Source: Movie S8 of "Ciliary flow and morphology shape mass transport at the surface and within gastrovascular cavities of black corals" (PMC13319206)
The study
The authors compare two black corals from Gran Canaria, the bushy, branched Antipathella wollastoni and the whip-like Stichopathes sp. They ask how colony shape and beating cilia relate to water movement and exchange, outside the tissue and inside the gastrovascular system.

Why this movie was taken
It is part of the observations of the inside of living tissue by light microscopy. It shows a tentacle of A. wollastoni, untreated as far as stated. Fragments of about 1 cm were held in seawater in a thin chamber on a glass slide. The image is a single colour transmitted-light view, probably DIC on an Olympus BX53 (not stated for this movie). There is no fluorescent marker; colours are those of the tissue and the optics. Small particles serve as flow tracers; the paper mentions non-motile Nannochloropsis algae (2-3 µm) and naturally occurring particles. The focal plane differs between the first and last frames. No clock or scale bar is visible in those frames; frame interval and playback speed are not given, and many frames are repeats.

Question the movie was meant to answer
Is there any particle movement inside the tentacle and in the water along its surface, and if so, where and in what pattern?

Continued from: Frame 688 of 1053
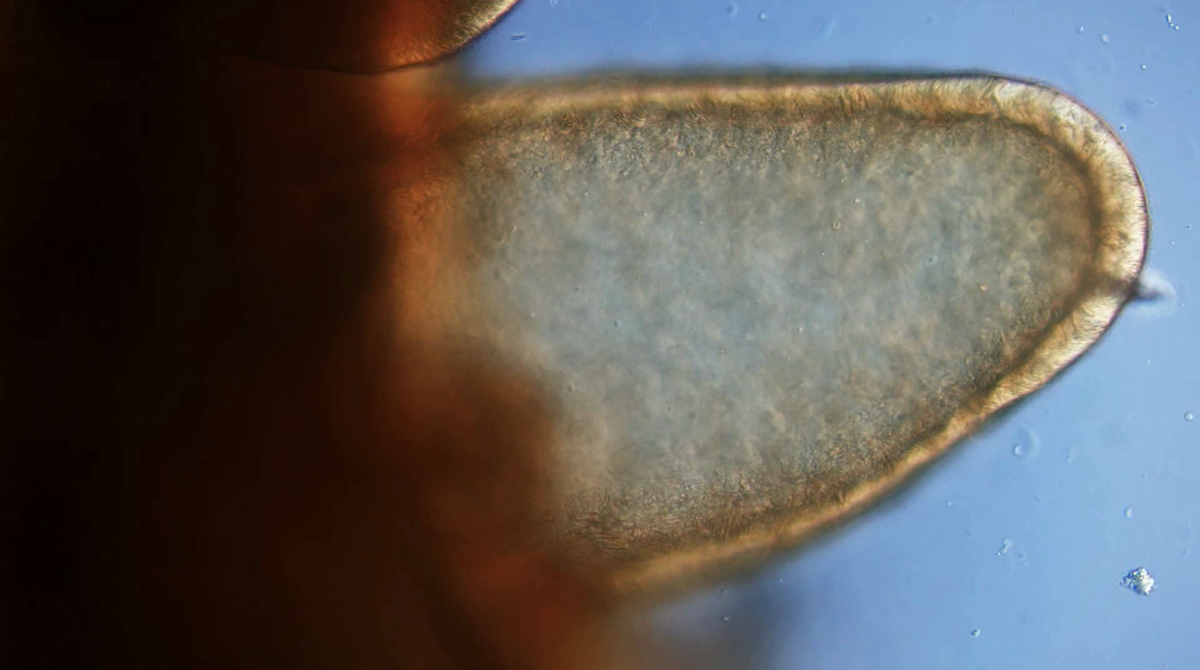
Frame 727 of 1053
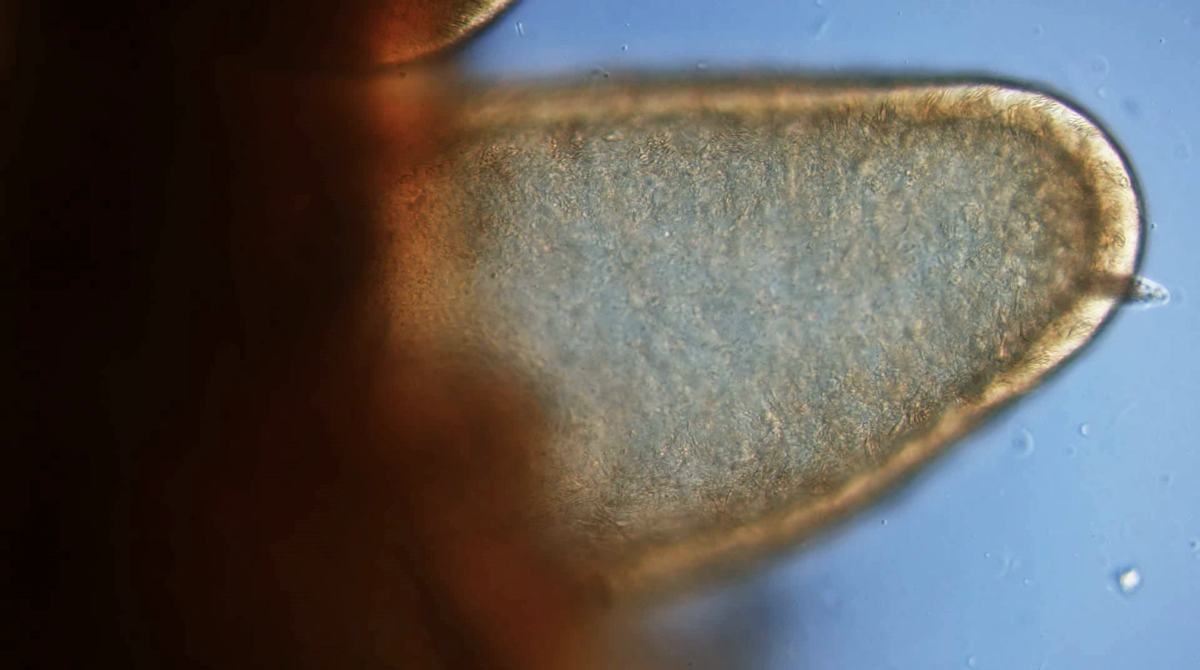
The lumen fluid is still streaming toward the polyp body, and a single particle shows it clearly. It starts near the tip and steps baseward through many successive positions, veering slightly toward the sloping flank, and a few others take parallel paths. The wall keeps its shape, again favouring gastrodermal cilia over contraction. The particle is clear while the facing wall is blurred, then softens as focus reaches that wall, but keeps moving at the same pace. This places it behind that tissue and fits flow inside the lumen. No tipward return appears at this depth.

Outside the sloping flank, particles close to the surface move tipward at roughly a third of that pace while those farther out turn away from the tentacle and the distant aggregate barely shifts, which fits continued epidermal transport.

With focus on the facing wall, short curved or rod-like elements appear across it and hold their places. They are probably stinging or adhesive capsules packed in the epidermis, seen from above. Beating cilia remain unresolved.

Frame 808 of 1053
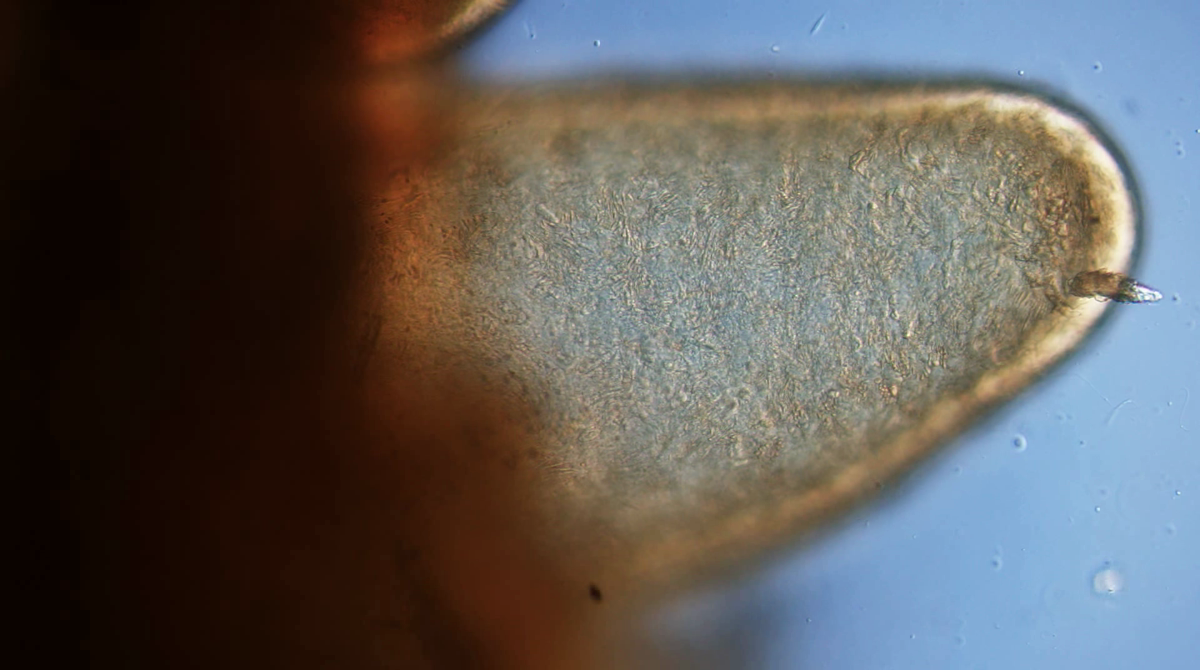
The epidermis facing the viewer shows how densely it is armed. As focus settles into that wall, short rods and curved elements sharpen across nearly the whole face and keep their places. They are probably stinging or adhesive capsules lying at varied angles, a store for prey capture. None visibly discharges.

Behind this wall the lumen stream goes on: two or three blurred particles can still be followed baseward, slowing near the base, so the flow has not stopped with the change of focus. Outside, particles beside the straighter flank and near the tip still move tipward, and beyond the tip several leave the tentacle outward, as converging surface streams should. Off the sloping flank small particles drift outward and somewhat tipward, whereas the large aggregate creeps baseward. Such differing directions do not fit one drift of the chamber; a slow return eddy is possible for the aggregate.

The strand at the tip also sharpens with this wall and can be followed inward over the tentacle's edge, so it appears to be anchored on the facing surface. Fine elements fan out around its inner end, perhaps capsules or epidermal cells tilted where the strand adheres. Mucus, caught debris or discharged threads could all explain it. The tentacle remains inflated without contracting.

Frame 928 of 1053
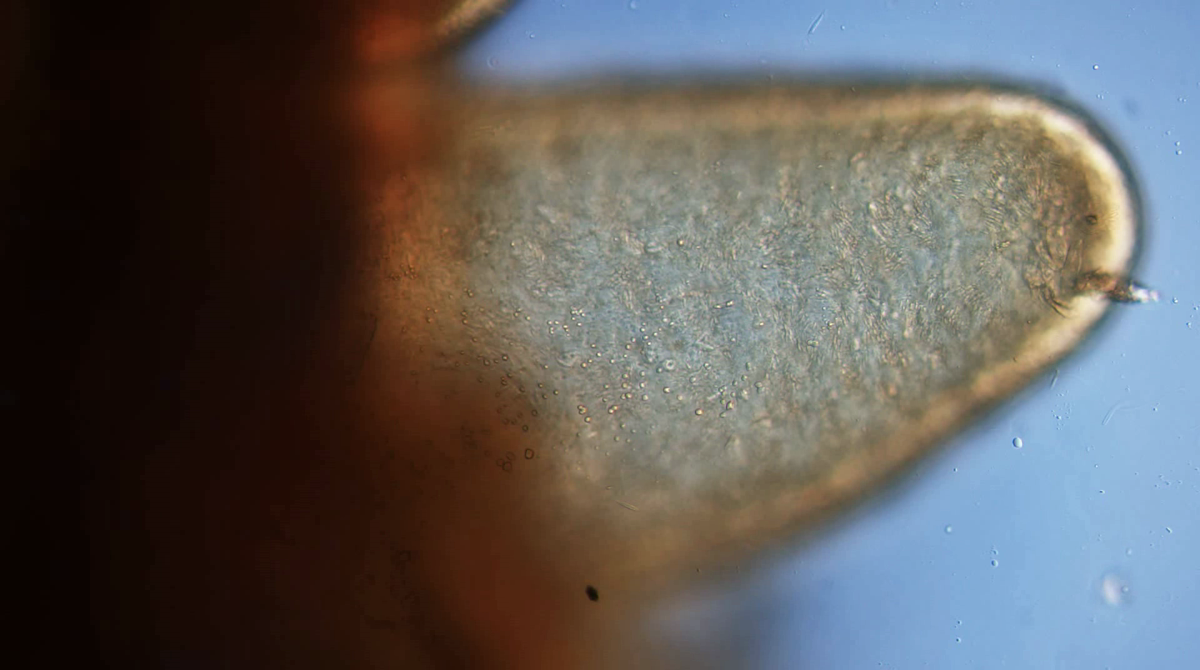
Lumen fluid keeps streaming toward the polyp body behind the facing wall. Several blurred particles pass beneath the capsules and can be followed from the distal half to the basal half, at about the speed of the earlier stream and on the same path, while the wall above them stays still. Gastrodermal transport therefore continues although the tentacle stays inflated and does not contract.

Otherwise, most of what is new comes from focus passing to another level of the facing wall. The slender capsules blur over the basal half, and a field of small rounded bodies sharpens there, densest toward the polyp body. Most hold their places once clear, so they are probably fixed in or on the tissue rather than carried in the lumen. They could be capsules seen end-on, gland-cell vesicles, or tracer particles caught in surface mucus; their depth does not decide between these. At the tip, fine curved threads show more clearly where the strand joins the facing surface, supporting anchorage there, and a dark round body nearby also stays put.

Outside, small particles move slowly tipward and outward on both flanks, so in opposite sideways directions, which one drift of the chamber cannot produce. The large aggregate creeps outward with almost no tipward or baseward progress. One small particle off the sloping flank does not move at all and is probably stuck to the glass. Ciliary beating cannot be judged.

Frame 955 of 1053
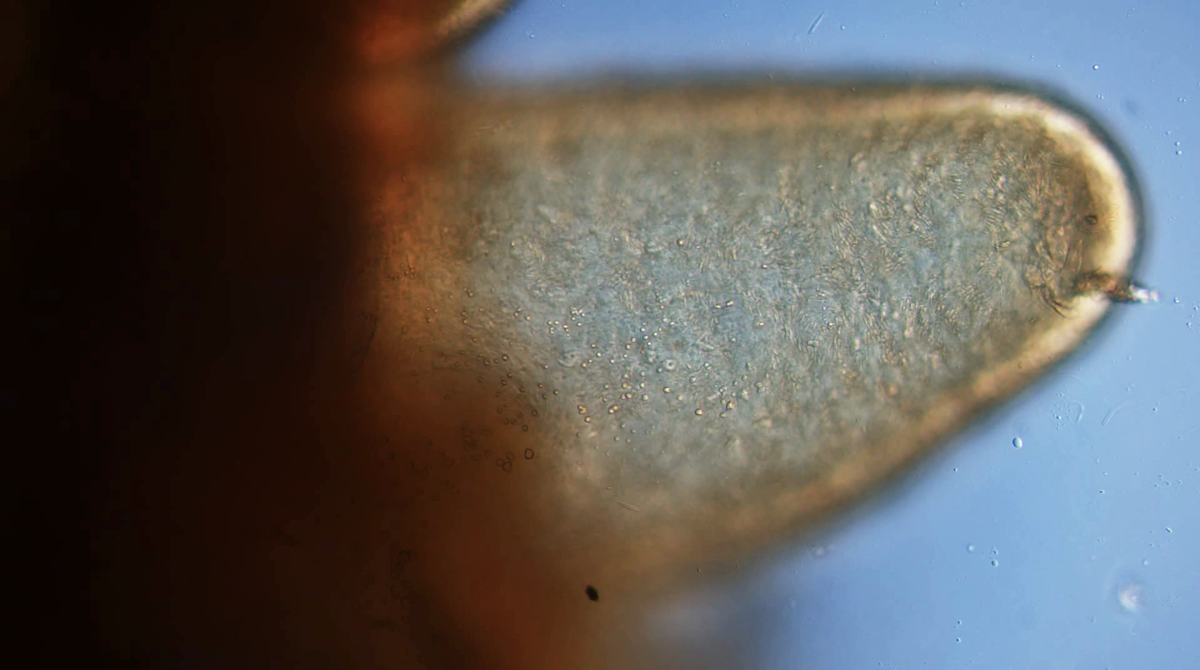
The lumen stream is still running toward the polyp body: faint, blurred particles behind the facing wall go on moving baseward, some near the tip end and others slowing close to the base. The facing wall itself holds still and the tentacle stays inflated, so gastrodermal cilia remain the likely drive.

The seawater outside moves too. The large aggregate drifts gradually outward and slightly tipward, and a slender body that began beside the sloping flank also moves away from the epidermis, with a small particle farther out going the same way. Beside the straighter flank a particle moves tipward and outward as well, so the two sides diverge. Water leaving the surface streams near the tip would do this; a single drift of the whole chamber would not, though drift may add to it. One small particle near the sloping flank stays exactly in place while its neighbours move, so it is probably stuck to the glass.

The rounded bodies toward the base, the capsules and the dark body near the tip all keep their positions, strengthening the view that they are fixed in or on the tissue. Ciliary beating cannot be judged at this focus.

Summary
The tentacle works as an inflated, blind tube with two moving fluid compartments, and both probably depend on ciliated epithelia. It never visibly contracts or bends, so muscular pumping is unlikely to drive the flow seen here. Inside, particles circulate. The main stream runs from the tip toward the polyp body through the middle and the sloping-flank half from the start to frame 955, slows near the base, and swings across toward the straighter flank. Fainter particles there turn tipward (1–331, 502–610). A cluster completes the picture: it drifts tipward on the straighter-flank side (331–382), rounds the blind tip (382–415) and runs baseward (415–502). Such circulation would carry gases and food to the closed end and return fluid to the polyp. Outside, water close to both flanks travels tipward, while water farther out off the sloping flank moves much more slowly and turns outward, and near the tip it leaves the tentacle. Such surface flow should help renew the boundary layer where exchange occurs. From about 727, focus rests on the facing wall, an epidermis packed with probable stinging capsules, but blurred lumen particles still pass behind it. Beating cilia were never resolved. The image ends after 955; the rest is black.

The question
Largely answered. Particles move both inside the tentacle and along its surface. Inside, the pattern is a loop: baseward along the sloping-flank side and the middle, tipward along the straighter flank, with turns at the tip and near the base. The baseward limb is very well supported, by over 300 tracks that almost all agree; the tipward limb rests on fewer, fainter particles and on the cluster. Outside, near-surface flow is tipward on both flanks, at speeds similar to or above the internal stream. Opposed directions past a still wall exclude whole-chamber drift. That the inner particles lie in the lumen is strongly supported, because they turn inside the tip wall and pass behind the facing wall, though depth was not measured. Speeds are only relative, and cilia as the driver are inferred; cilia-driven surface currents are known in other black corals, along the stalk and toward the mouth and tentacles (PMC13111671).

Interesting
First, the lumen cluster turned round the tip, sped up several-fold, then fell to about a third of its top speed where the stream crosses toward the straighter flank (355–535). I am confident of the turn and the slowing. Why tipward flow sits on one side is unclear; gastrodermal cilia might beat in different directions on the two sides, or the loop might be a slice of a three-dimensional flow. Tracking tracers through a focal series at a known frame rate, with and without arrested cilia, would test this.

Second, a strand at the tip stays anchored to the facing surface, with fine curved threads around its inner end (808–955). It may be mucus, trapped debris or discharged capsule threads. Attachment is fairly certain; identity is not. Mucus-binding lectin, high-magnification DIC or electron microscopy could separate these.

Third, small rounded bodies are densest toward the polyp body and hold their places (928–955). They may be capsules seen end-on, gland vesicles or tracers caught in mucus. I am fairly sure they are fixed, but not what they are. Comparing tentacles without added particles, checking for algal chlorophyll fluorescence, and sectioning the wall would help.

